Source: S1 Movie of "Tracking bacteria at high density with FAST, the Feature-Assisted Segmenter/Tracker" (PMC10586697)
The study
The authors present FAST, software that segments and tracks individual bacteria in dense groups using several cell features (such as position, length, width and fluorescence), and test it on simulated and real image series.

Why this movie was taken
It is an example for the lineage-tracking test, using an existing time-lapse of non-motile E. coli (dataset 140408_01_cib). The cells carry a GFP transcriptional reporter for colicin Ib (cib) expression (green). Left: phase contrast merged with GFP. Middle: individual cell trajectories drawn over phase contrast, coloured by instantaneous cell length. Right: lineage tree over phase contrast; thin lines are trajectories of individual cells, thick lines are division events, both coloured by number of generations since the founder cell. The meaning of each particular colour is not given. The overlays are automated output with no manual correction. Clock in h:min, 00:00 to 07:05, about 5 min per frame (worked out from the clock and frame count). Scale bar 5 µm.

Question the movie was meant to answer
How do individual cells move, change length and divide over time, and how are GFP signal and related cells distributed in space?

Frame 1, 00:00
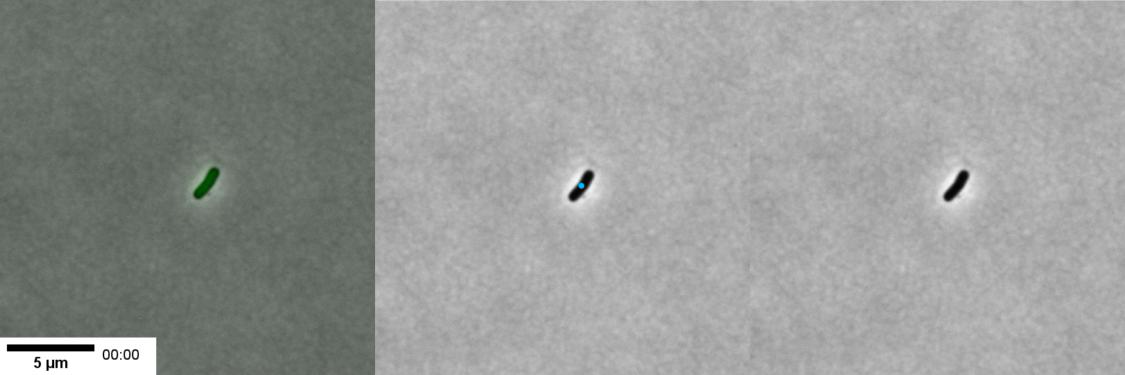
A single *E. coli* cell is about to found a colony in which every descendant can be traced back to it. These rods grow by inserting new peptidoglycan along their side walls while copying and separating their chromosome. FtsZ then organises a septum at mid-cell, and each daughter inherits one old pole and one new one. Because the cells are non-motile, any movement should come mainly from elongation and from daughters pushing on one another.

The GFP reporter reads transcription from the cib promoter, which drives the pore-forming toxin colicin Ib. In other work this promoter is repressed by LexA and Fur, so DNA damage (the SOS response) or iron shortage raises its activity, often unevenly between cells. If the GFP is stable, as is usual, brightness will reflect the balance between synthesis and dilution by growth, and daughters will inherit their mother's GFP. Relatives may therefore look alike without any signalling between them.

The founder is now alone, about 2 µm long and slightly curved, with no visible constriction, so it is probably early in its division cycle. It carries modest GFP spread through the cytoplasm, with no cell yet to compare it to. One frame cannot show whether it is already growing or still in lag.

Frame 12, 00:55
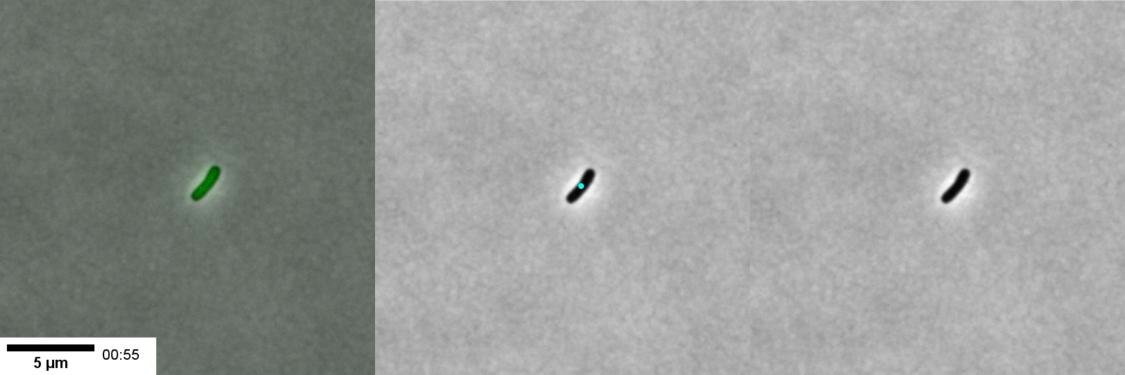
The founder has begun to elongate, but slowly: it gains only about 10–15% in length over 55 minutes, keeps its width and curve, and shows no constriction. At a steady rate it would need several hours to double, whereas *E. coli* in rich medium can divide every 20–30 minutes. It is therefore probably leaving lag, rebuilding ribosomes and metabolism after transfer to fresh medium, though poor medium or low temperature would also slow it. Its centre stays in place while its ends creep outward, as expected if a non-motile rod inserts new wall along its sides.

The cell also appears to have gained cib-driven GFP. The peak near 00:45 is unreliable because the background brightened too, but at 00:55 the background is back near its starting level and the cell remains brighter. With so little growth to dilute it, GFP could build up from steady cib transcription or maturation of existing protein, so this need not mean SOS induction.

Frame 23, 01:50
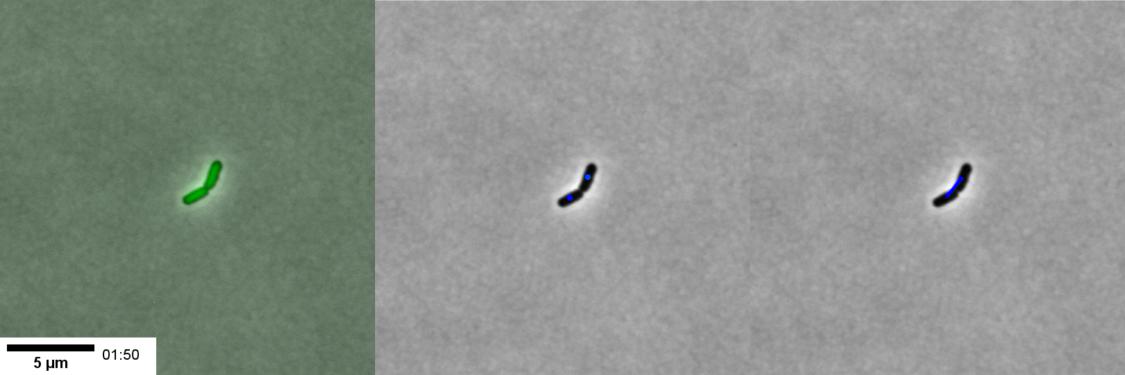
The founder has completed its first visible division cycle, growing and then splitting near mid-cell. It gained roughly a third in length in 55 minutes, over twice its earlier pace, which supports an exit from lag, though doubling would still take about two hours. It was one gently curved rod with at most a faint waist at 01:30; by 01:35 a notch and a kink had appeared at mid-cell and the tracker was following two daughters. FtsZ-guided septal synthesis was probably building the new poles there, but phase contrast cannot show exactly when the cytoplasms separated.

The daughters still touch at their new poles, and the founder's gentle curve has become a kink. With the septum no longer a stiff join, growth against surface friction probably pivots them.

The founder divided at only about 1.4 times its starting length, so it may have been further through its cycle than I first suggested. Both daughters show similar GFP, consistent with shared cytoplasm. At 01:00 and 01:30, when background levels match, the cell is equally bright although it grew by nearly a fifth in between, so new GFP was probably being made about as fast as growth diluted it.

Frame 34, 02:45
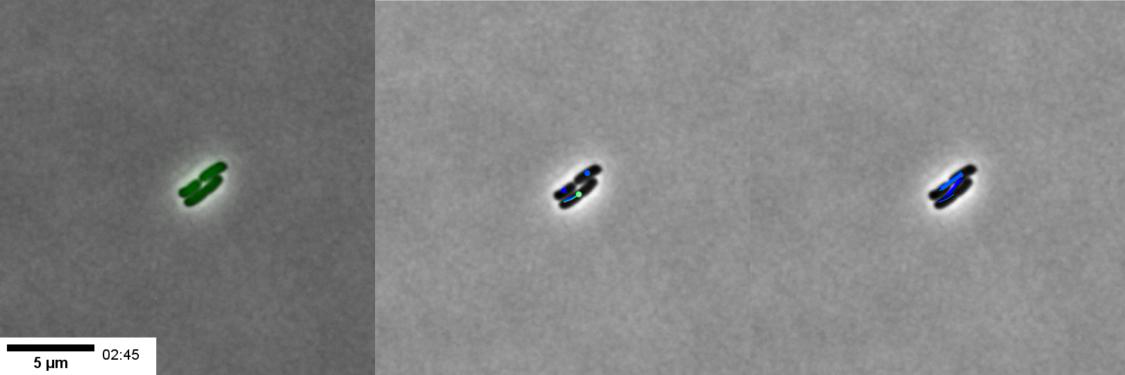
The colony has grown faster and changed from an end-to-end pair into a side-by-side cluster of three. From 01:50 to 02:45 one daughter lineage grew by about 80% in total length and the other by about two-thirds, implying doubling in roughly 60–75 minutes and further supporting recovery from lag.

Until 02:25 the elongating sisters stayed joined at their new poles while their kink sharpened. Within the next five minutes the junction gave way: by 02:30 the new poles had slid past each other, and by 02:35 the sisters lay parallel. Growth alone would not shorten the pair, so this looks like release of a loaded junction, without motility. In other work over 90% of E. coli sister pairs slide together like this on agar, even without flagella, but few do on a less adhesive gel (PMC2818839); old poles also grip the surface more firmly, putting sisters under tension (PMC5856753). Either could apply here.

The longer sister has now divided, while the shorter shows no clear septum, consistent with size-linked division control. The sisters' GFP was equal at 02:25; by 02:45 the divided lineage is slightly brighter than its undivided aunt within the same frame. The overall dimming coincides with the lowest background of the interval, so it is not evidence of falling expression.

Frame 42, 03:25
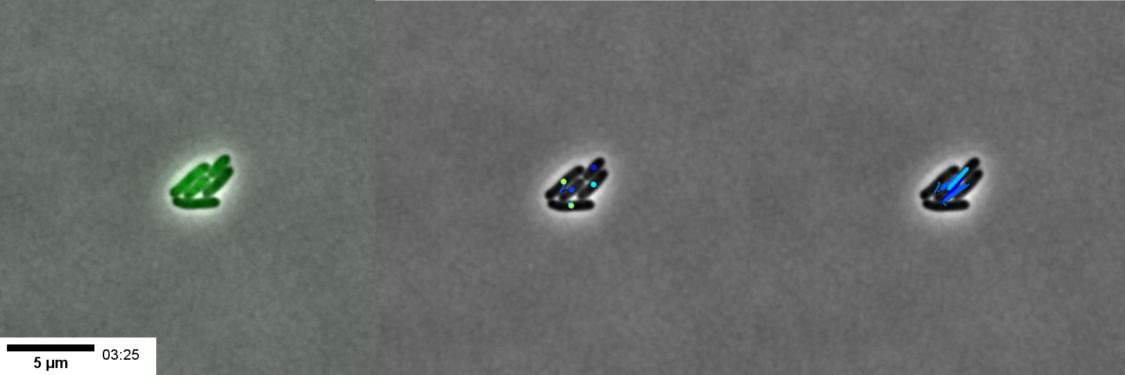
The colony has grown from three cells to five and buckled from two parallel files into a broader raft. The founder's still undivided daughter notched near its middle by 02:50 and was two cells by 02:55–03:00, leaving two pairs joined end to end. By 03:05 both had folded abruptly: in one, a sister slid alongside the other; in its neighbour, one sister swung outward. Elongation probably stored compressive load that fresh polar junctions could no longer hold, as in the earlier slip. The swung-out cell then lengthened by roughly a third in 20 minutes, implying doubling in about 45 minutes, so growth is still quickening. By 03:20 the longest cell at 03:00 had divided while shorter ones kept elongating, again fitting size-linked division.

The founder's two daughter lineages now differ in GFP. At 03:00 the two cells of the first-divided lineage are about 1.4–1.5 times as bright as their two cousins in the same frame. The two files then lie symmetrically side by side, so neither flicker nor glow from neighbours explains the gap. The dimmer lineage has faded since 02:25 by nearly what growth alone would dilute, while the brighter one has held its level. So cib transcription probably slackened in one branch and continued in the other, and each passed its state to both daughters.

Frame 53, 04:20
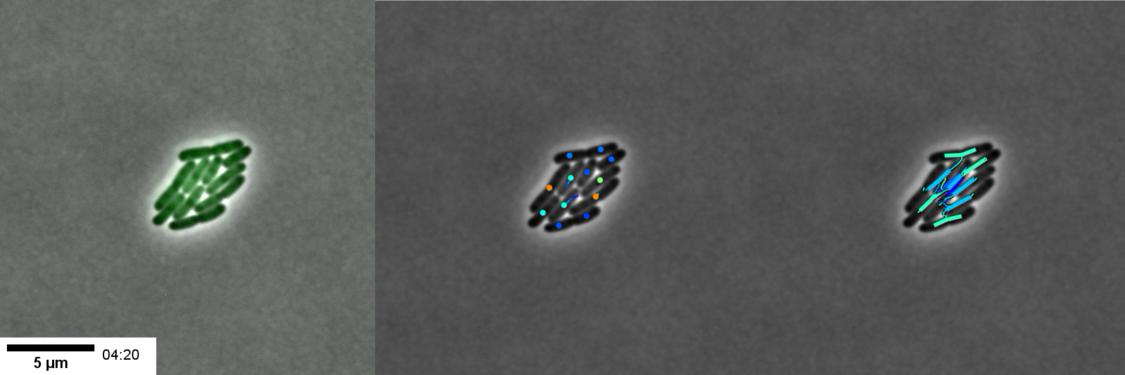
The colony has slightly more than doubled, from five or six cells to about thirteen in 55 minutes, and its area has grown about 2.5-fold, so it now doubles in roughly 40 minutes. The swung-out cell gives a direct cycle time: it had split by 03:45, and one daughter had divided again by 04:20, roughly 35 minutes later. Lag appears to be over.

Packing alternates between alignment and buckling. By 03:35 the swung-out cell had turned back parallel to the raft, probably steered by contact with its neighbours. From 04:00 to 04:20, a long cell on the opposite flank pivoted outward as cells beneath it elongated, then divided at the edge. Growth pressure probably levers rim cells outward because nothing restrains them there, and small gaps have opened inside.

The GFP difference between the founder's two lineages persists but narrows. Both have cells on the rim, yet the pivoting flank cell of the brighter branch stays about 1.2–1.6 times as bright as the rim cell on the other flank, so position alone cannot explain it. Between 03:40 and 04:10, at similar background, that flank cell dims by over a third, about what growth would dilute, and a relative further along the raft ends equally dim. The brighter branch is probably now making little new GFP and diluting what it inherited.

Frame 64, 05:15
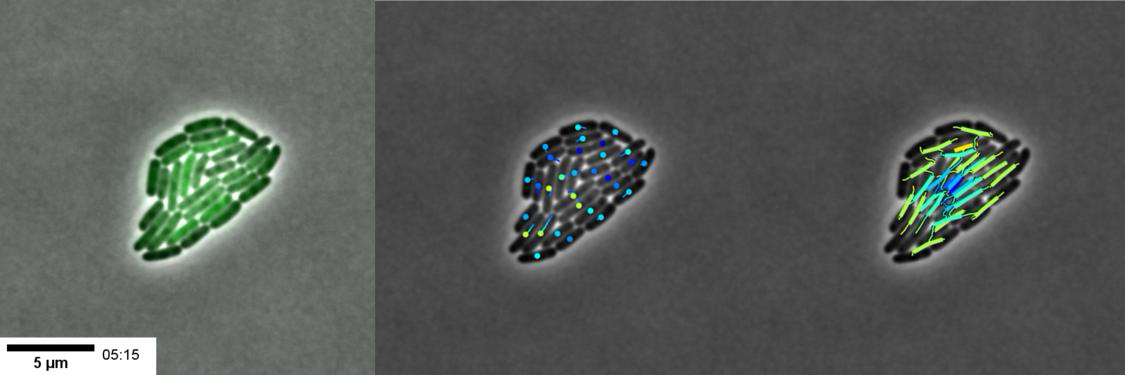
The colony has grown from about thirteen cells to a little over thirty in 55 minutes, so numbers and area double in roughly 40–45 minutes. Some divisions cluster: several elongated cells around the rim and lower flank divided together between 05:00 and 05:10. Cell number nevertheless climbed fairly steadily, and the mean area per cell hardly oscillated, so any cell-cycle synchrony is local and weak.

The raft is also breaking into misaligned domains. The outward-levered pair folded at its junction by 04:30, and its outer cell turned along the rim, then divided by 05:05. From 04:50 to 05:15, a group on one flank rotated together, ending nearly 45° from the main files. Uneven growth pressure probably buckles whole files, as in other non-motile rod colonies.

One interior cell has raised its cib output on its own. It stood out from 04:30, divided by 04:45, and passed the signal to both daughters, which were about 1.6 times as bright as the typical interior cell from 04:40 to 05:00 and still 1.5 times at 05:15. Equally enclosed neighbours with similar phase contrast did not brighten, so this is probably a pulse of transcription that is now slowly diluting. A second pair, sisters born on the lower flank by 05:10, is also about 1.5 times as bright by 05:15. A brief SOS response, local iron shortage or random promoter firing could each do this.

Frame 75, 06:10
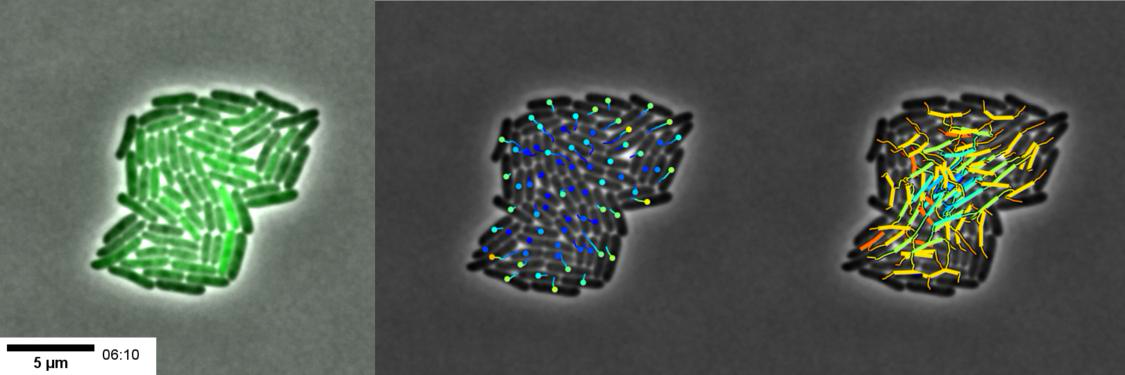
The colony has roughly doubled again, to about 70 cells, and uneven cib expression has sharpened into one very bright pair. Its mother, just inside the lower flank, was one of the two flank sisters already about 1.5 times as bright as typical interior cells at 05:15, and it stayed so to 05:40. It divided by 05:45–05:50, and its two end-to-end daughters climbed to about 1.75 times by 06:10, above equally enclosed neighbours. Since growth dilutes stable GFP, that rise needs continued or renewed transcription in both. The mother's sister, along the lower edge, was equally bright at 05:40, but its own daughters stood out less by 06:00. The state is therefore inherited but not fixed: one branch renewed it and the other let it dilute. A few other cells, including some in the upper lobe, reached about 1.5 times.

SOS-driven release of LexA is a candidate, but normal division argues against a strong SOS block. The cells remain intact.

Meanwhile, the flank file bowed by 05:40 and swung upright by 06:00 as an upper rim cell levered away, leaving a notch between two lobes. Growth pressure probably buckled the file there. Many rim cells lengthened until about 05:40, then divided by 06:00, so rim cells keep some shared timing.

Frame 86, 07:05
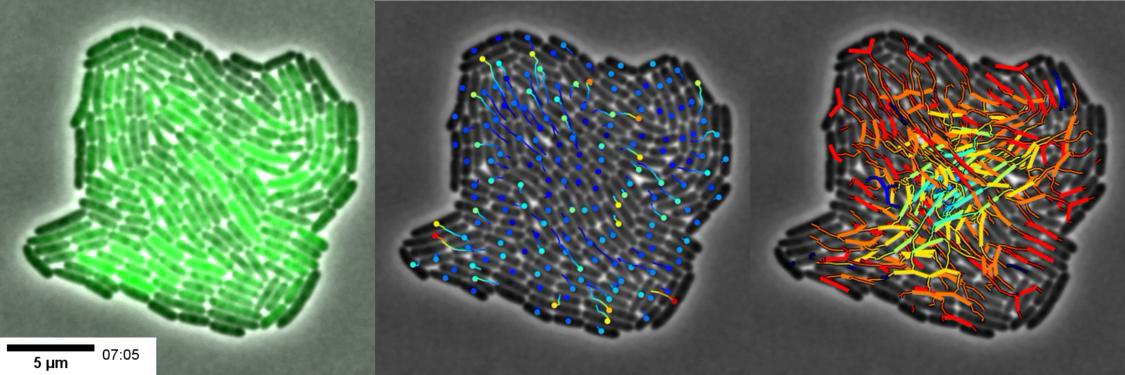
The colony is still growing exponentially while cib expression becomes patchier. Its area has grown about 2.4-fold, from about 70 cells to perhaps 180–190, so the doubling time holds near 40–45 minutes and crowding has not visibly slowed growth.

The bright pair divided into an end-to-end file of four by about 06:30, further evidence against a strong SOS division block. The two descendants nearer the upper lobe stayed bright to 06:55 while the other two faded toward their neighbours, so inherited GFP is probably being diluted in some and topped up by continued transcription in others. A separate cell just inside the lower rim brightened from 06:25. It descends from a dim rim cell outside the bright file, so its induction looks independent; it divided by 06:55, about 15 minutes after its dimmer sister. Others inside the upper lobe's flank were bright by 06:50. The interior looks brighter at 07:05 mainly because the background rose; at matched background it changed by under 10% from 06:10 to 06:55. No lysis is apparent, as might be expected: group B colicins such as colicin Ib generally lack a lysis gene (PMC7374059).

Mechanically, the kinked bright file straightened into a diagonal by 06:40, and the notch beside it has nearly filled as both lobes expanded. Between 06:20 and 06:35, upper-corner cells swung upright, opening a new dent in the rim.

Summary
One non-motile *E. coli* founder grew into a colony of about 180–190 cells through seven to eight rounds of elongation and mid-cell division. It lengthened only 10–15% by 00:55 and divided by about 01:35. Growth then quickened: doubling took roughly 60–75 minutes by 02:45 and 40–45 minutes from about 03:25 to 07:05, with no visible slowing from crowding. This fits recovery from lag.

Growth also supplied the movement. Each rod elongated along its axis and pushed its neighbours. Sisters slid side by side between 02:25 and 02:35, files folded at 03:05, rim cells levered outward from 04:00, and the raft broke into misaligned domains by 05:15. By 07:05 it was a lobed sheet.

GFP reporting cib transcription was equal in the first sisters, but by 03:00 one lineage was about 1.4–1.5 times as bright as the other, a gap that narrowed by 04:20. Single cells then induced in turn: one interior cell from 04:30, two flank sisters by 05:15, and a lower-rim cell from 06:25. One flank sister gave the brightest pair (06:10) and a file of four (06:30), in which some descendants stayed bright and others faded.

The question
The movie answers it partly. It clearly shows that growth and contact displace cells, and that rods lengthen and divide repeatedly (01:30–01:35, 02:50–03:20, 03:45–04:20). Length is readable in phase contrast, but its overlay has no scale.

Relatives tend to stay near one another: the tree spreads outward from the founder's site (05:15, 07:05), and the bright pair became a contiguous file (06:00–06:30). Folding and sliding also separate sisters. Isolated early-generation marks near the rim at 07:05 are probably broken tracks, since the overlays are uncorrected.

GFP is patchy, partly shared by relatives (03:00, 04:45–05:15, 06:10) and partly independent (06:25). Contrasts within a frame are reliable, but background flicker limits comparison across time, and summed glow prevents firm rim-versus-interior claims.

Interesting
1. Sister junctions seem to fail abruptly (02:25–02:30, 03:00–03:05). Fresh poles may stay attached until growth against friction overloads them, turning a chain into a raft; substrate attachment shapes this in other work (PMC2818839, PMC5856753). I am confident of the slip, less of its cause. Vary gel stiffness or surface adhesins, and image faster with a membrane dye.

2. Bright cib cells kept dividing without marked filamentation or lysis (04:45, 05:45, 06:25–06:55), and daughters inherited the state for a generation or so before some lost it. This could reflect mild or transient SOS, local iron limitation, or random promoter activity; the lack of lysis is less telling, because group B colicins generally lack a lysis gene (PMC7374059). I have good confidence in uneven expression, low confidence in its cause. Pair the reporter with a separate SOS reporter and a constitutive control, then test added iron and non-cleavable LexA.

3. Some rim and flank cells divided together several generations after founding (05:00–05:10, 05:40–06:00), although colony-wide number rose smoothly, so synchrony is at most local. Shared birth time or rim position may produce it. My confidence is low to moderate. Compare corrected sister and cousin cycle times across many colonies, with a labelled replisome and FtsZ.

